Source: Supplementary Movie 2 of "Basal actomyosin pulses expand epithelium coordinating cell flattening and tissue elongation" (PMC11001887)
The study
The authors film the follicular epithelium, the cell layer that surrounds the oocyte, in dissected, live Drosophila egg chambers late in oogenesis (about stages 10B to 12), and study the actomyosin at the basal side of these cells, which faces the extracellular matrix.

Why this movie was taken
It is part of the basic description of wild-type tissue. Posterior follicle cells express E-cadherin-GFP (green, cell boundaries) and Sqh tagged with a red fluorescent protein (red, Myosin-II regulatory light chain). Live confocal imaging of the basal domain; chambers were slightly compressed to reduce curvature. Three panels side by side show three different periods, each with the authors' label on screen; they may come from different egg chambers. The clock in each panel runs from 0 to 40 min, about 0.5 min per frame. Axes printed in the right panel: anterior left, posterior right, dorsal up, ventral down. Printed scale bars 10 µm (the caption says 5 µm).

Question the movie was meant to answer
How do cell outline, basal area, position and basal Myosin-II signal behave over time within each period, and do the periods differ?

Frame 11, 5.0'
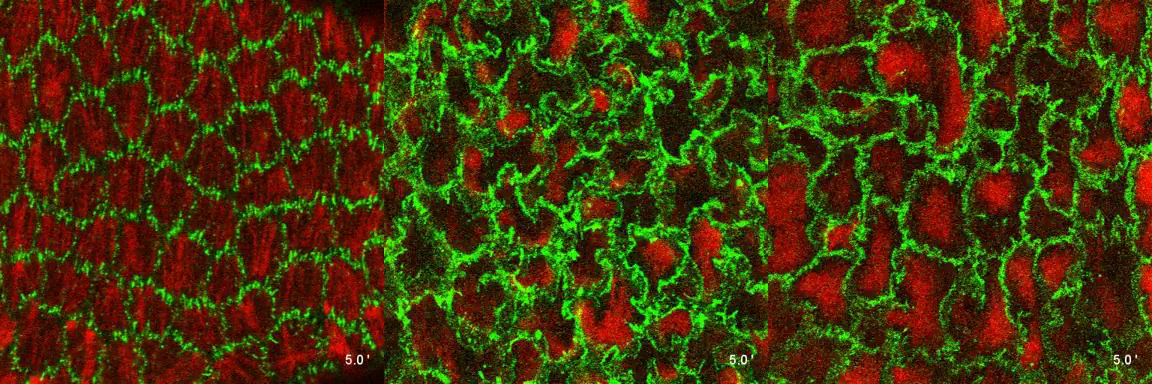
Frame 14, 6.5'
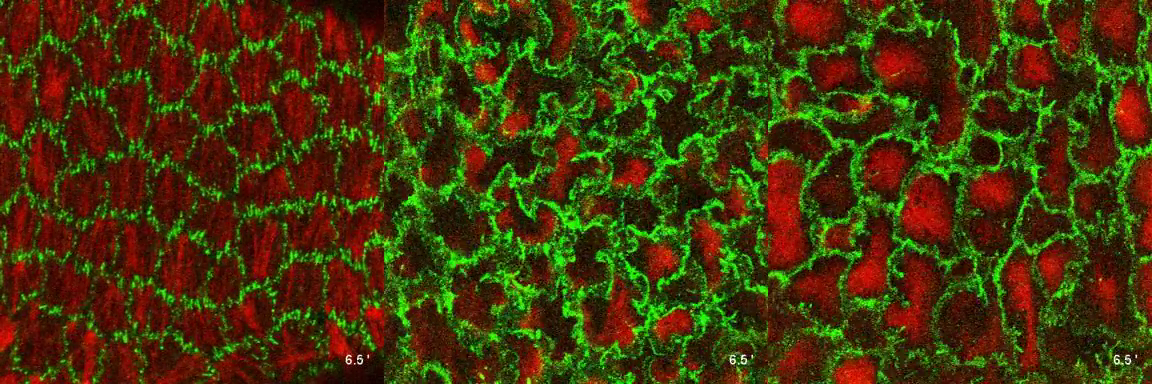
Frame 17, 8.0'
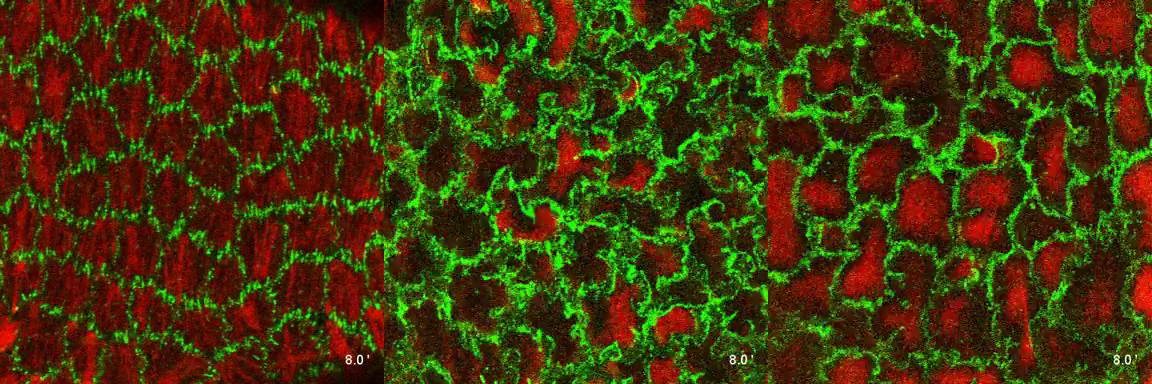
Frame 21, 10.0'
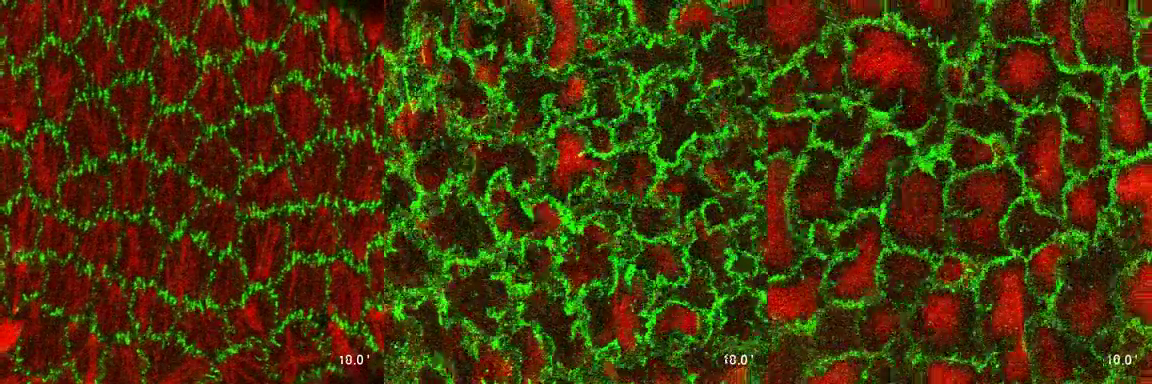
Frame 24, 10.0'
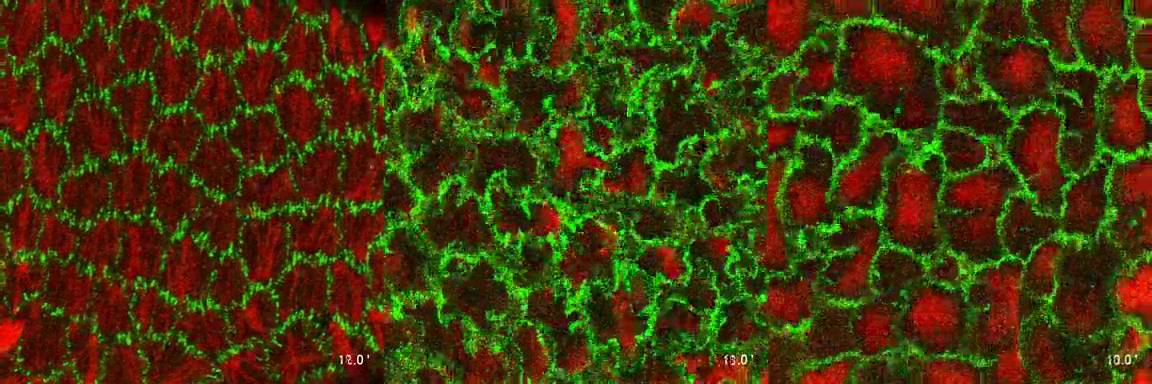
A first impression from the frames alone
A free-ended E-cadherin spur divides one basal face into two Myosin-II pools, then shortens as the face doubles in width. Seen: an incomplete E-cadherin line separates dorsal and ventral Sqh pools that often load at different times (about 12-25'). Later Sqh runs continuously past the free end (29-33'). By 40' only a short spur remains inside one broad face about 18.5 µm wide, against about 9 µm at 8'. Inference: an infolded lateral membrane may act both as a barrier that lets half a cortex pulse alone and as a membrane store that opens during spreading. Loss of a border between two cells (fusion, or a border leaving the plane) is a less likely but striking alternative.

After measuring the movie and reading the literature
A closing hook leaves a partial seam
In two neighbouring follicle cells of one film, a membrane seam ends freely inside the cell base with motor protein gathered on both sides; in one of them the seam is left when a folded lobe opens into the main face, and the authors appear to show that same cell as a single cell without remarking on the seam.

What could not be tested comes first. The movie is one focal plane without a nuclear or cytoplasmic marker, so whether the two halves are one cell, and whether the line blocks anything, are inferences.

Seen: in the increasing and spreading panel, one follicle cell carries an E-cadherin line that ends freely inside its basal face for about 35 min. Myosin-II forms a dorsal and a ventral pool beside it. Dorsal loads first, ventral joins near frame 16, they alternate at frames 25 and 29, then ventral pulses mostly alone every 4-5 min. Later, Myosin-II curves around the free end. The anterior neighbour shows a second spur with split pools at frames 55-64. That makes 2 cells of 1 panel, and 0 of 2 other movies, which lack resolution.

Against the first account: the face widens 1.4 to 1.6-fold, not twofold, and no shortening of the spur is established.

On the barrier: half-to-half correlation in frames 12-44 is -0.39, the lowest of 15 faces, about p=0.07 by rank, and +0.46 afterwards. Against it, narrower windows give only about -0.1, the neighbour with a spur is ordinary at +0.40, and dorsal silence near the wall persists after the pools can connect. I give the barrier 0.25.

The origin is clearer. At frames 2-3 the ventral part is a closed pocket in this plane. Over frames 3-8 its posterior border fades from 176 to 34 (interior about 20) while its dorsal border stays at 106-150 and becomes the seam. I read this as a hooked basal lobe from the ruffling phase opening into the main face (0.8). The authors' outlines hook around the lobe, ruffling is basal only, and 242 µm² is within their range. Against: it is larger than any enclosed tracked face here (227). A tilted border between two cells remains possible (0.13).

The paper shows what appears to be this cell in Fig. 1b and Supplementary Fig. 3a as one cell with two pools. No passage retrieved mentions the seam; Figs 2-7 and several supplementary figures were not opened. The images are published, and what remains is a description of the seam's origin and a weakly supported idea. A z-stack with a cytoplasmic marker would decide.

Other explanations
1. Two cells with a complete border tilted out of the plane (about 0.13). For: closed pocket at frames 2-3, separate early pulses, large final area in this panel, one plane about 1 µm inside the cell. Against: Sqh continuous around the tip, line free at one end for about 30 min, authors' single outline. Not testable here.

2. Fusion of two cells or real border loss (about 0.03). For: a border falls from 176 to 34 in 2.5 min. Against: area within the published range; the persisting line is not the lost one. One search found no follicle-cell fusion, which is weak evidence.

3. Within the best explanation, a thin tongue of a neighbour between lobe and body instead of a self-fold (about 0.3). Cannot be separated with this marker.

4. Sub-face pulsing without any barrier as the cause of the asynchrony (about 0.65). For: cells 11, 23 and 9 have 0.07, 0.06 and -0.21 in frames 12-44 (cell 9's track is poor, its area changes abruptly), and the neighbour with a spur is ordinary. Against: the dark gap lies on the line in both spur cells.

5. Compression or display artefact (below 0.03). The line is present before the codec smearing, and in the published figure.

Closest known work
Nearest opened: PMC11001887, the source. Same: cells, phases, and apparently this cell with its spur and two pools. Left as new: only the description of the seam's origin (a closed pocket opening) and the untested idea that it separates pulses. PMC4759631 (opened by keyword, no matching passage): earlier-stage basal myosin oscillation. Abstract openings only: PMC5399299 and PMC5865161 (Rho1 and ROCK control of basal oscillation), PMC8371123 (membrane invaginations as reservoirs in other cells), PMC4359736 (furrows compartmentalise membrane in the syncytial embryo).

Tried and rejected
Spur-length thresholds missed the visible line; the looser one serves only to say that shortening is not shown. Track label 26 before frame 45 is unreliable: its split from 32 does not follow a border. Neighbour-pair correlations scatter around zero and cannot tell one cell from two. Doubling of width was tested and not reproduced. Area does not settle one cell against two: ordinary in the paper's range, large among enclosed faces here.

